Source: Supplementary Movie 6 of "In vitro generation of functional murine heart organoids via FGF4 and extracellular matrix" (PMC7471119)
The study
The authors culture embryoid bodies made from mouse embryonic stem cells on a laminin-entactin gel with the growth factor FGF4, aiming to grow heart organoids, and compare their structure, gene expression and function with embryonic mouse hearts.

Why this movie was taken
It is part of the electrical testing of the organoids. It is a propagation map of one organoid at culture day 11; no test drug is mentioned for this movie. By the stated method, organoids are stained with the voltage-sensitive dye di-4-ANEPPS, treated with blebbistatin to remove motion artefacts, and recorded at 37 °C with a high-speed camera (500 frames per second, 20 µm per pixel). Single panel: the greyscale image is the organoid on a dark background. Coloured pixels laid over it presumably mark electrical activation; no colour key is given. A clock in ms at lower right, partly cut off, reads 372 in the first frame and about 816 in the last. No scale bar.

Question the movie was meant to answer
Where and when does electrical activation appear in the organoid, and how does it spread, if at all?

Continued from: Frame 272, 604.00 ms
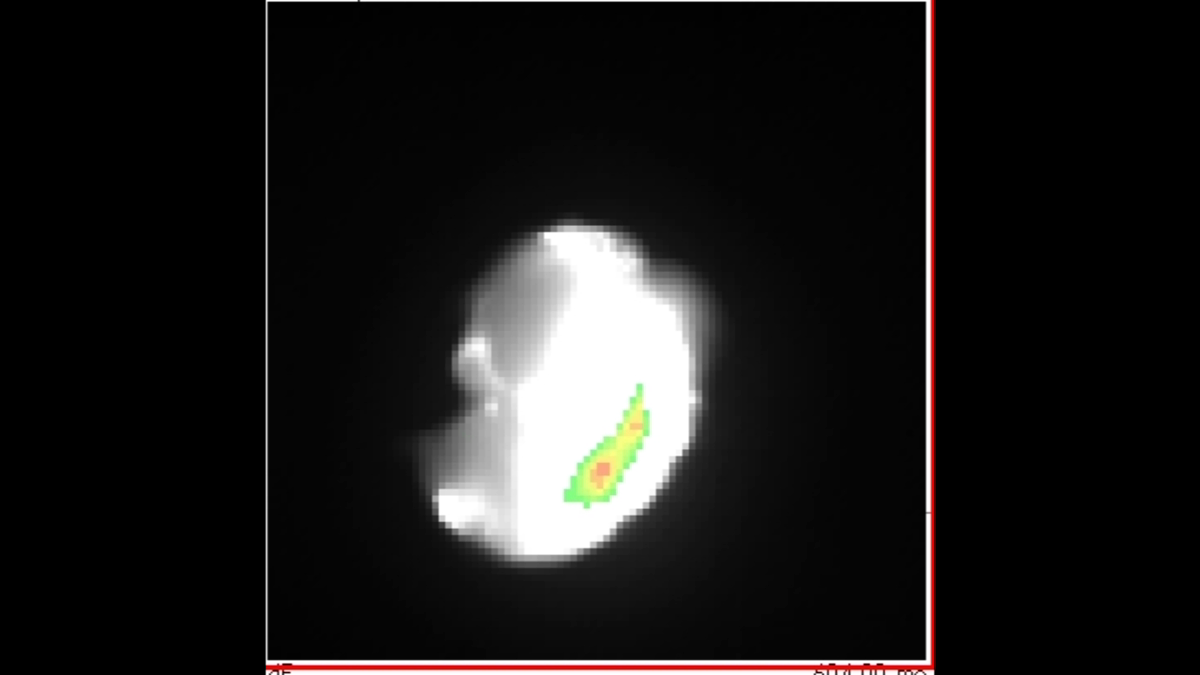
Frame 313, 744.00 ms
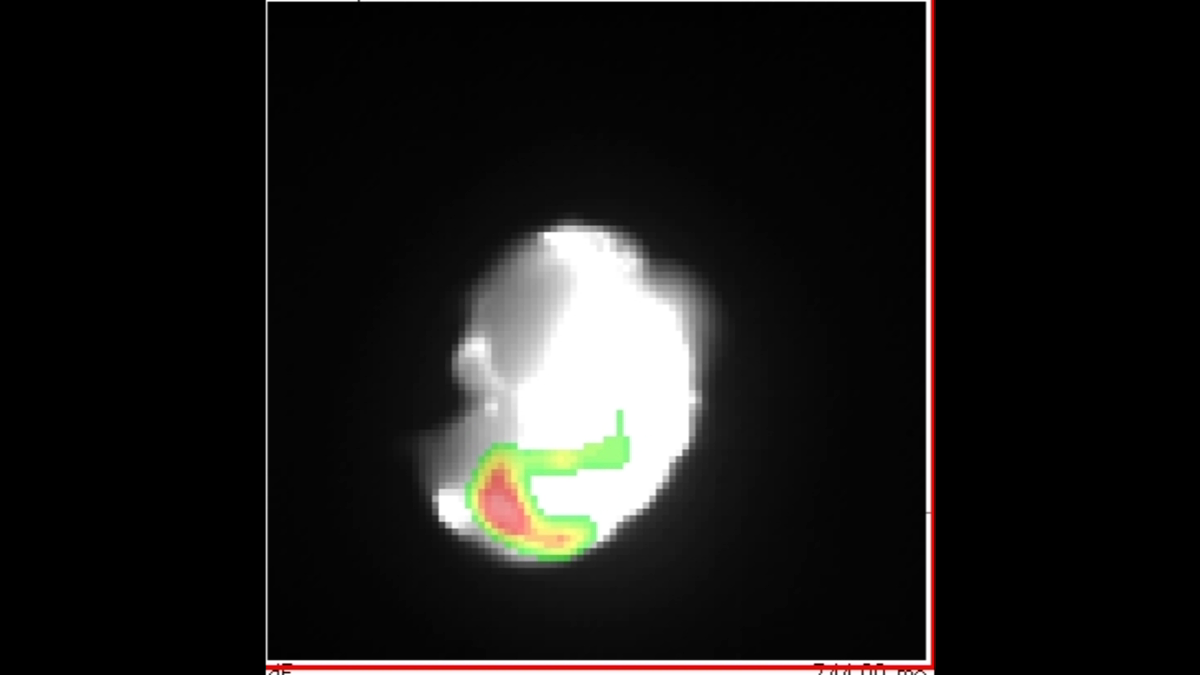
The third event now becomes a travelling wave: cardiomyocytes in the main mass probably excite their neighbours through gap junctions, while tissue behind the front recovers. Taking the earlier clock as 694 ms, the front moves about 300 µm in 50 ms, away from the shoulder. It averages 6 mm/s, fastest between about 710 and 726 ms.

The original strip fades as the signal broadens, perhaps because the front must charge a wider sheet of cells. A strong focus then builds at the border with the nearby dimmer region, while the middle clears from about 734 ms. This leaves a curved band, strongest at its leading side, with a fading upper arm and a stronger arm along the outer rim.

The band overlaps the dimmer region by roughly 150 µm, so part of it may be excitable muscle, though blur could contribute. This corrects my earlier reading of purely local excitation. Residual movement could shape the rim signal, but sequential activation and recovery favour slow conduction. The cap and shoulder stay silent.

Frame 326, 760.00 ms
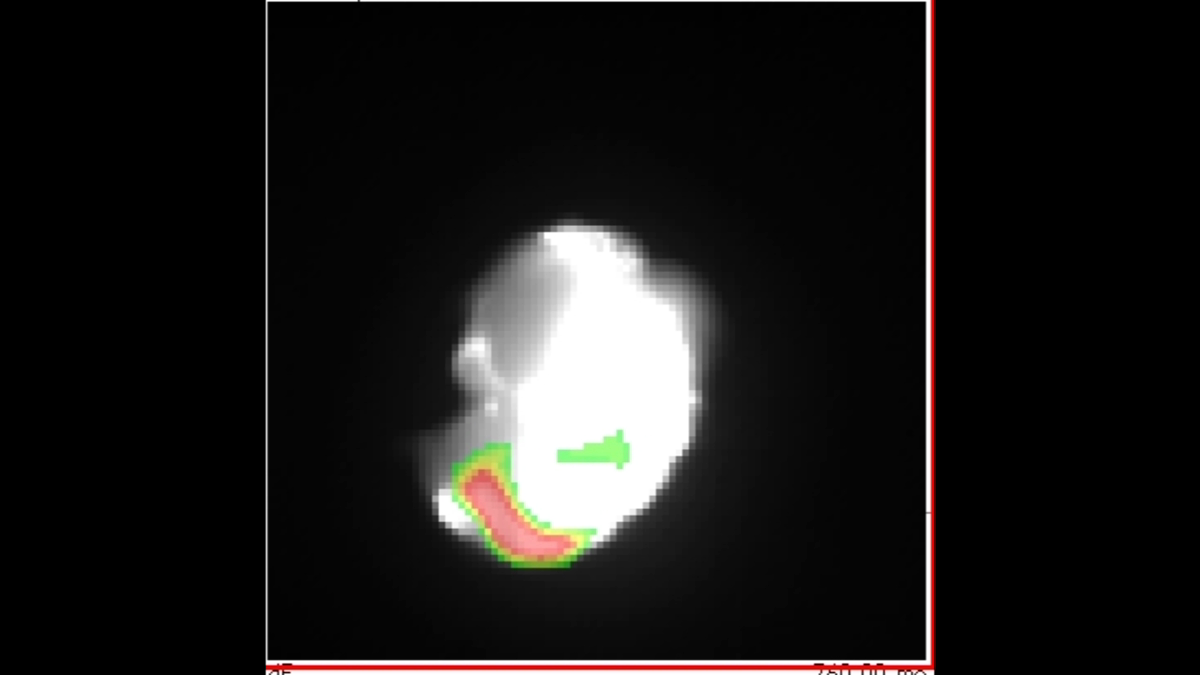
The third wave is now recruiting cardiomyocytes along the main mass's outer rim, where inward current is probably driving the upstroke in cells that were only partly depolarized. The strong core lengthens from about 320 to 400 µm, mostly by 752 ms. Much of this is growth within tissue already showing signal, so near-simultaneous firing contributes as well as conduction. The front moves only about 50 µm farther into the dimmer region, roughly 3 mm/s, so propagation appears to slow. The inner edge clears by a similar amount, consistent with recovery behind the front, though slight residual movement could shift both edges.

The upper arm separates by about 752 ms and shrinks back to a part of the main mass that joined the strip between about 675 and 700 ms, where a weak, even signal persists. The focus where the event began has already cleared, as a travelling wave predicts, but cells beside this remnant that fired at much the same time cleared by about 740 ms, so my earlier description of orderly recovery was too neat. The remaining cells may repolarize slowly, or bright, nearly saturated fluorescence may distort their signal. The cap and shoulder remain silent.

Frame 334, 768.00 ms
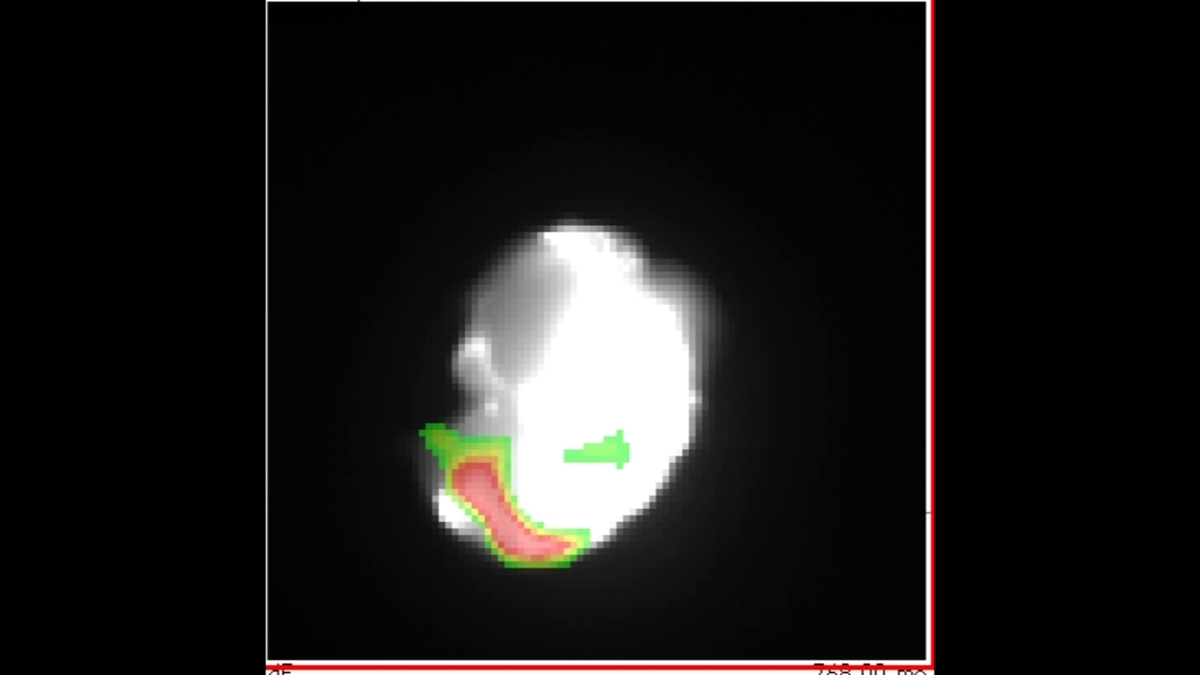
The third wave reaches farther into the dimmer region beside the main mass, where cardiomyocytes probably depolarize as neighbouring excited cells pass current through gap junctions. The broad front gains only about 20 µm in 8 ms, roughly 2.5 mm/s, matching its recent slow pace. In contrast, a weak tongue about 100 µm long appears along the region's outer margin between 764 and 766 ms, then widens and strengthens by 768 ms.

Taken literally, that is about 50 mm/s, far faster than the rest of the wave. A small group there more likely crosses threshold almost together, after subthreshold current has already raised its voltage. Since the tongue partly overlies very faint tissue edge, scatter or slight movement against a dim baseline could also create it. The strong core shifts slightly in the same direction while its far end on the rim barely recovers, so most cells remain depolarized.

The weak strip in the main mass hardly changes, which fits slow repolarization or distortion by near-saturation. The cap and shoulder stay silent.

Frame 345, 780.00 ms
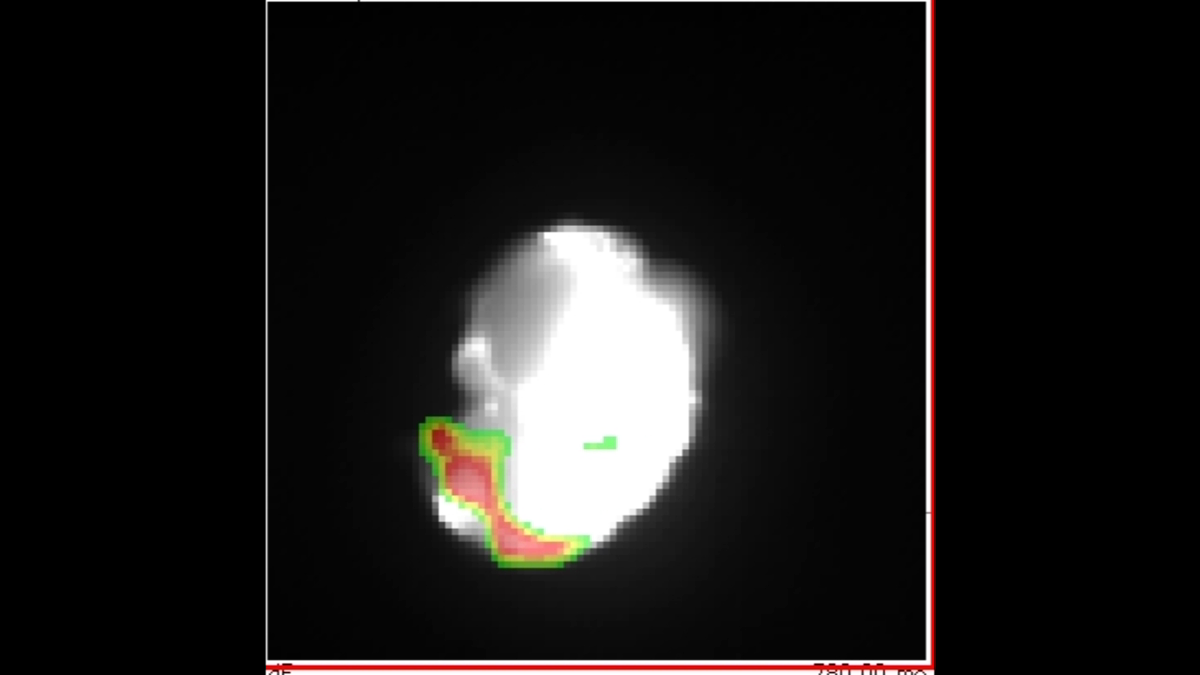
Cardiomyocytes at the outer margin of the dimmer region probably complete their own upstroke, so the tongue that appeared at 766 ms was the start of a sustained event. It grows only about 20 µm, but its signal climbs in place: a strong focus appears about 150 µm from the main core's centre by 774 ms and nearly joins it by 780 ms. Growth at a separate focus favours a small group firing together, perhaps brought to threshold by gap-junction current, over a continuous wavefront. Scatter or movement over this very faint tissue could still exaggerate it.

The adjacent broad front gains only about 20 µm in 12 ms, so conduction there has nearly stalled. Behind it, the strong core narrows to a waist at the border with the main mass, where cells probably repolarize first, while those along the rim stay depolarized.

The weak strip in the main mass shrinks in place from about 200 to 95 µm, supporting slow repolarization over a fixed artefact. The cap and shoulder remain silent.

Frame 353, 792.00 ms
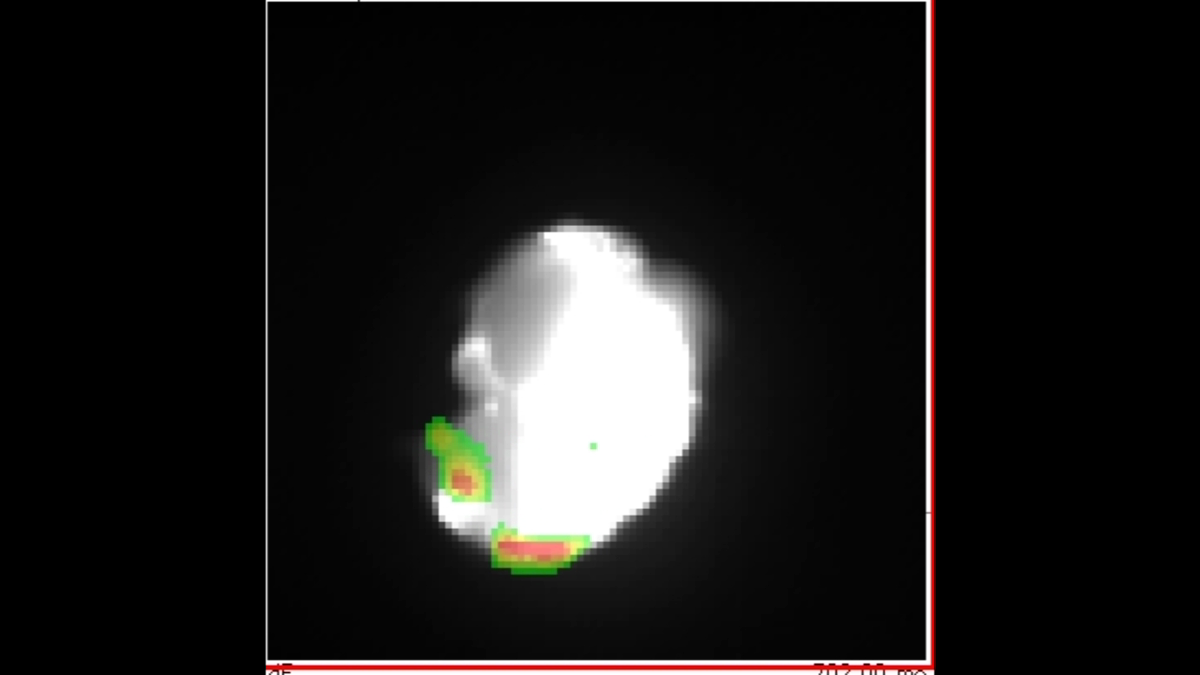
The wave stops advancing and its cardiomyocytes begin to repolarize, presumably as outward potassium current overtakes fading calcium current. The dimmer region loses strong signal fastest: its strong core shrinks from about 165 to 80 µm, the side facing the main mass retreats about 60 µm, and the outer-margin focus weakens from about 784 ms, losing its strong signal by 790 ms. The waist at the border breaks at about 790 ms, leaving two separate active groups.

The main part of the dimmer region fired within a few milliseconds of the rim, and its outer margin about 25 ms later, yet both weaken before the rim. That suggests shorter action potentials there, or, at the margin especially, weak depolarization spread passively from neighbours without a full regenerative response. The margin focus stayed strong for only about 15 ms, so calling it a sustained event was too strong.

The rim arm keeps a strong core about 220 µm long. From 788 ms its edge also creeps one pixel beyond the tissue, as the cap's did, so residual movement or scatter may prolong its signal. The weak strip in the main mass is down to one pixel, and the cap and shoulder remain silent.

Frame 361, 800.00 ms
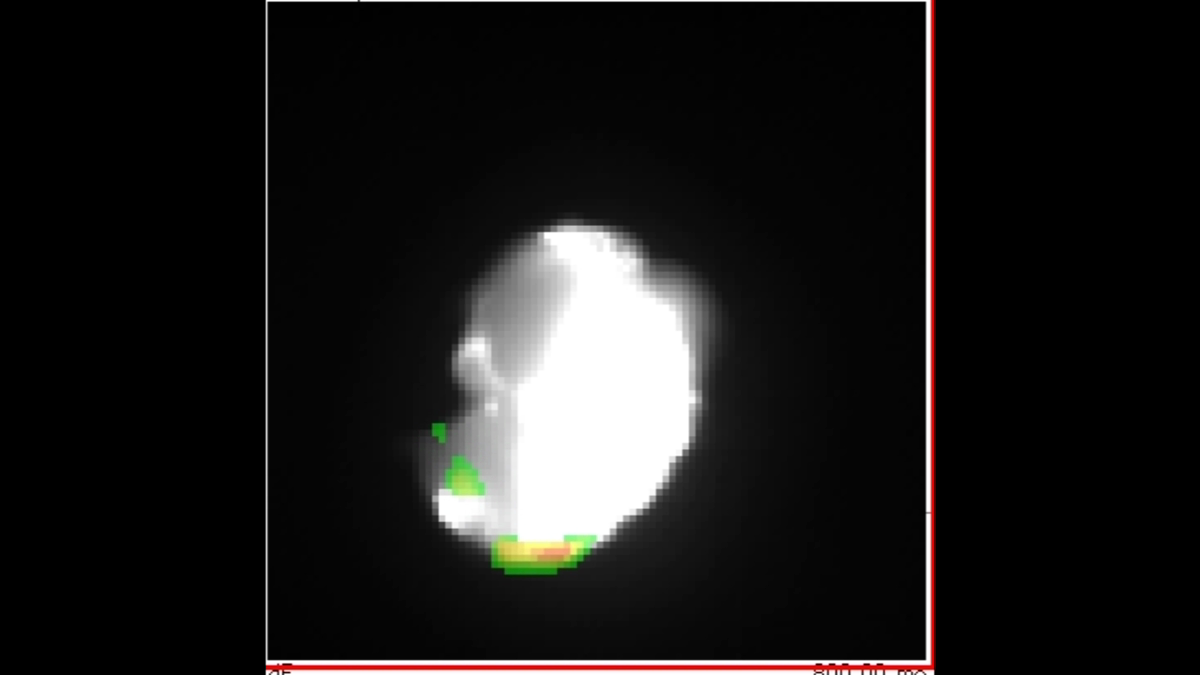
Repolarization now dominates the whole third event, probably because outward potassium current exceeds the remaining calcium current everywhere that is still active. The dimmer region leads: its strong core disappears by about 796 ms, and its patch shrinks in place to about 120 µm. The outer-margin tongue thins and is cut off by 800 ms as a remnant of about 40 by 60 µm on very faint tissue, where scatter may contribute.

Along the rim, the signal weakens within an almost unchanged outline. The strong core shortens from about 220 to 120 µm, clearing first beside the dimmer region, and a gap opens on its main-mass side. The two ends of the rim had fired within about 5 ms of each other, so this order probably reflects local differences in repolarization or signal strength more than firing order. The pixel-wide fringe beyond the tissue stays fixed, which favours scatter or smoothing over progressive movement.

The last pixel of the strip in the main mass disappears by 794 ms. Cells in this remnant stayed above threshold for up to about 105 ms, against about 40 ms in the neighbouring middle of the mass, so either they repolarize unusually slowly or near-saturation distorts their timing. No new site fires.

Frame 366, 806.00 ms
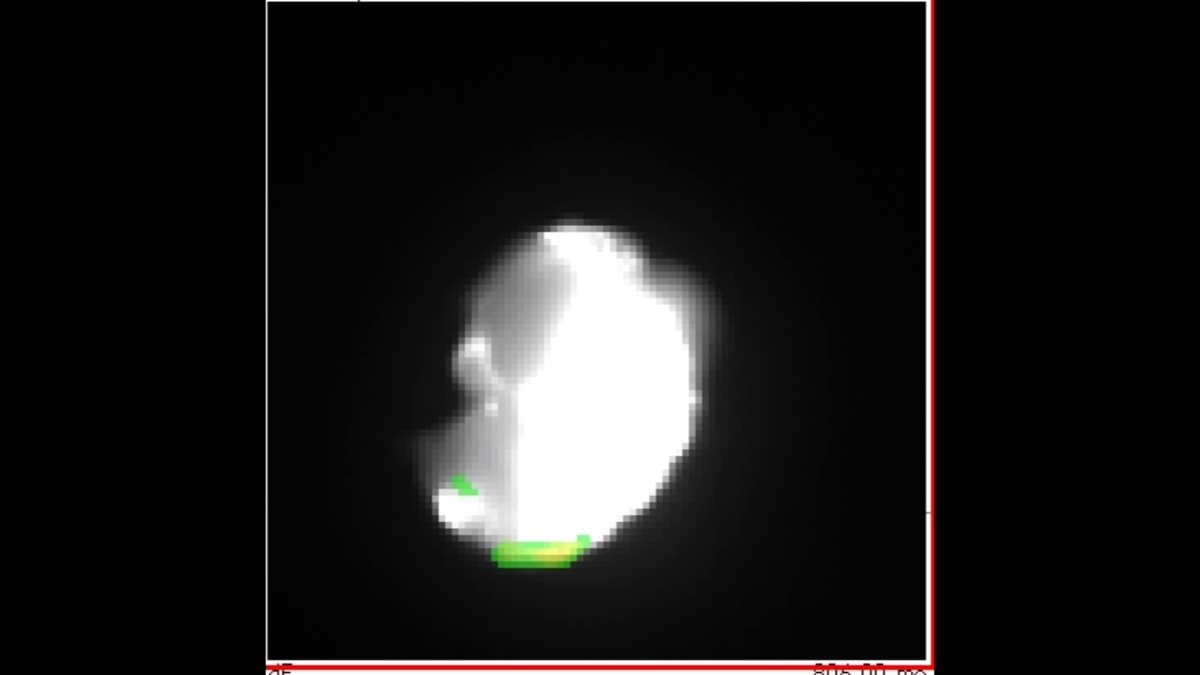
The third event's cardiomyocytes continue repolarizing together, presumably because outward potassium current now dominates with little inward calcium current left to oppose it. In the dimmer region, the tongue's remnant disappears by 802 ms, and the remaining patch shrinks from about 120 to 80 µm at a weak level, so these cells are still ahead of the rim in recovery.

Rim cells lose their strong core by 806 ms, but the active strip shortens only slightly, from about 320 to 300 µm. Signal falls across the whole strip more than its ends retreat, which suggests near-synchronous recovery with little travelling repolarization. The end away from the dimmer region stays strongest; its cells did not fire later than the other end, so slower repolarization or a larger signal there is more likely.

The fringe beyond the tissue narrows from about 160 µm and vanishes as the rim signal weakens. This further favours scatter or smoothing over outward movement, unlike the cap's drifting remnant. No new site fires.

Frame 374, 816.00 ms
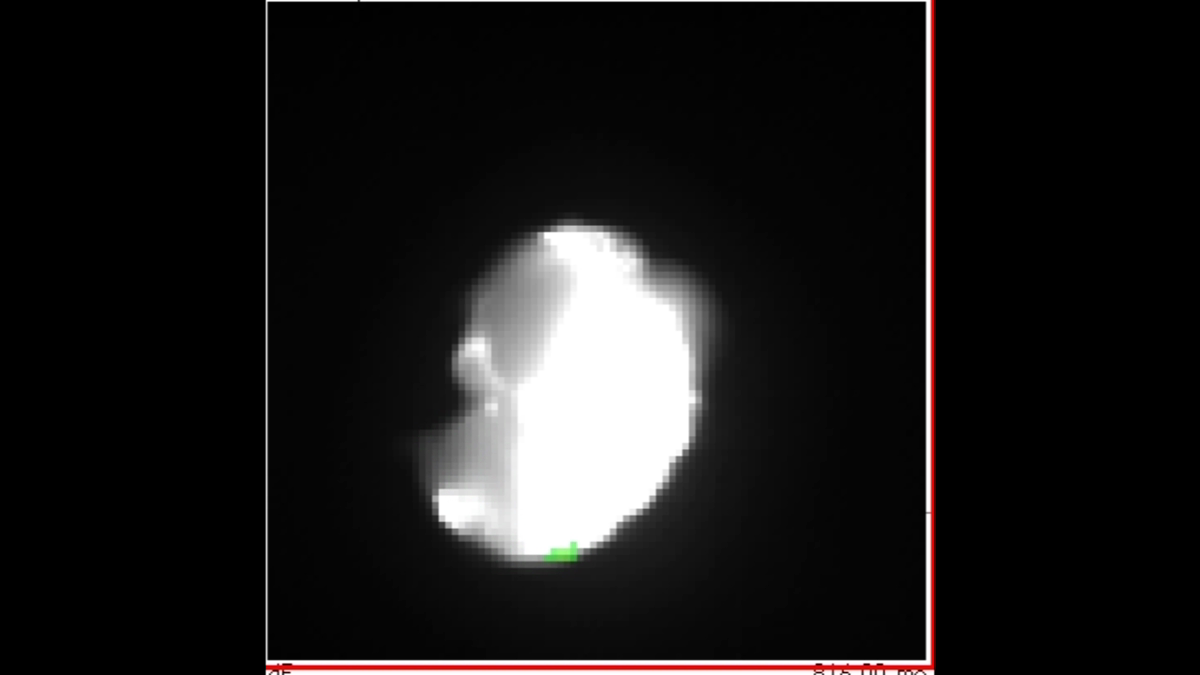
The third event is almost over: the dimmer region's last cells fall below threshold by 812 ms, and rim cardiomyocytes are nearly repolarized, presumably as outward potassium current restores rest. The rim first weakens and thins within a nearly constant length of about 300 µm. Between 812 and 814 ms its half beside the dimmer region drops out, leaving about 150 µm, then 100 µm by 816 ms, at the end away from that region.

Recovery is therefore directional, not near-synchronous as I wrote. Because both halves of the rim fired within about 5 ms of each other, longer action potentials or a stronger signal at the far end explain this better than firing order: strongly active cells there stay above threshold about 75 ms, against about 65 ms in the nearer half.

The movie thus shows three sites firing in sequence: cap, shoulder, then main mass, at about 375, 490 and 600 ms, with visible spread mainly in the third. Delayed coupling and separate pacemakers both remain possible. The cap has not refired in 440 ms, so without a second beat the constancy of these delays cannot be tested.

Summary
Cardiomyocytes in this day-11 organoid depolarize group by group. In heart muscle generally, inward current drives the upstroke, gap junctions pass excitation on, and outward potassium current restores rest. Here the cap at one end of the main mass fires first (about 375 ms), peaks near 394–400 ms and has mostly recovered by 440 ms. A faint remnant beyond the rim lasts until 486 ms. Cells in the adjoining shoulder, centred about 210 µm away, start at 486–492 ms, peak near 512 ms and have almost recovered by 550 ms. A third event starts as a weak spot inside the main mass at about 600 ms and lingers there until about 645 ms. It then lengthens (cut-off clock probably 694 ms), travels toward the far rim and enters the neighbouring dimmer region by 744 ms. There and along the rim cells strengthen until about 780 ms; the front stops by 792 ms and repolarization is nearly complete at 816 ms. The third event probably includes slow gap-junction conduction, but scatter, display thresholds and residual movement could shape all three. The greyscale tissue never shifts, but it may be a still image, so movement is not excluded.

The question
The movie answers partly. It shows where and when activation appears: cap (about 375 ms), shoulder (486–492 ms), then main mass (about 600 ms), as in the frames at 384, 492 and about 694 ms. Sequential spread is clear only in the third event, from the main mass to its rim and the dimmer region, at roughly 2–10 mm/s (about 645 to 780 ms). The 792–816 ms frames show it ending. How the three sites relate remains unanswered. The shoulder fires right beside the cap, whereas about 140 µm of silent tissue separates it from the third site. Delayed coupling and separate pacemakers are both possible, and the cap does not refire to test whether the delays repeat.

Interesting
First, the sites fire in order along one side of the organoid, with similar gaps of about 115 and 110 ms. The authors' title reads the movie as atrium-like propagation before ventricle activation. Cap and shoulder almost touch, so a link between them would need a delay at a narrow boundary; rabbit hearts show such a step delay where atrium meets atrioventricular node (PMC10154624). Independent pacemakers would also fit. The order is clear; its cause is not. Recording many beats, pacing the cap, and cutting or blocking gap junctions (carbenoxolone) would test it.

Second, the third wave is very slow. Rabbit atrioventricular node conducts at roughly 60–100 mm/s, and stable propagation is estimated to need about 50 mm/s (PMC10154624), so smooth conduction is doubtful. Strong uncoupling makes propagation discontinuous (PMC4201087); sparse connexins, or groups firing in turn, could explain the pace. Moderate confidence, because thresholding and movement affect the front. Connexin 40/43 staining, nifedipine or tetrodotoxin, and simultaneous calcium imaging would help.

Third, recovery varies: the dimmer region's outer margin fires about 25 ms after the rim yet recovers first, some main-mass cells stay active up to about 105 ms, and the other dimmer region never activates beyond the cap's edge. This could mean different cardiomyocyte types and non-muscle tissue; low confidence, given near-saturation. Microelectrode recordings, lower-exposure ratiometric mapping, and troponin, MLC2a and MLC2v staining of the same organoid would test it.

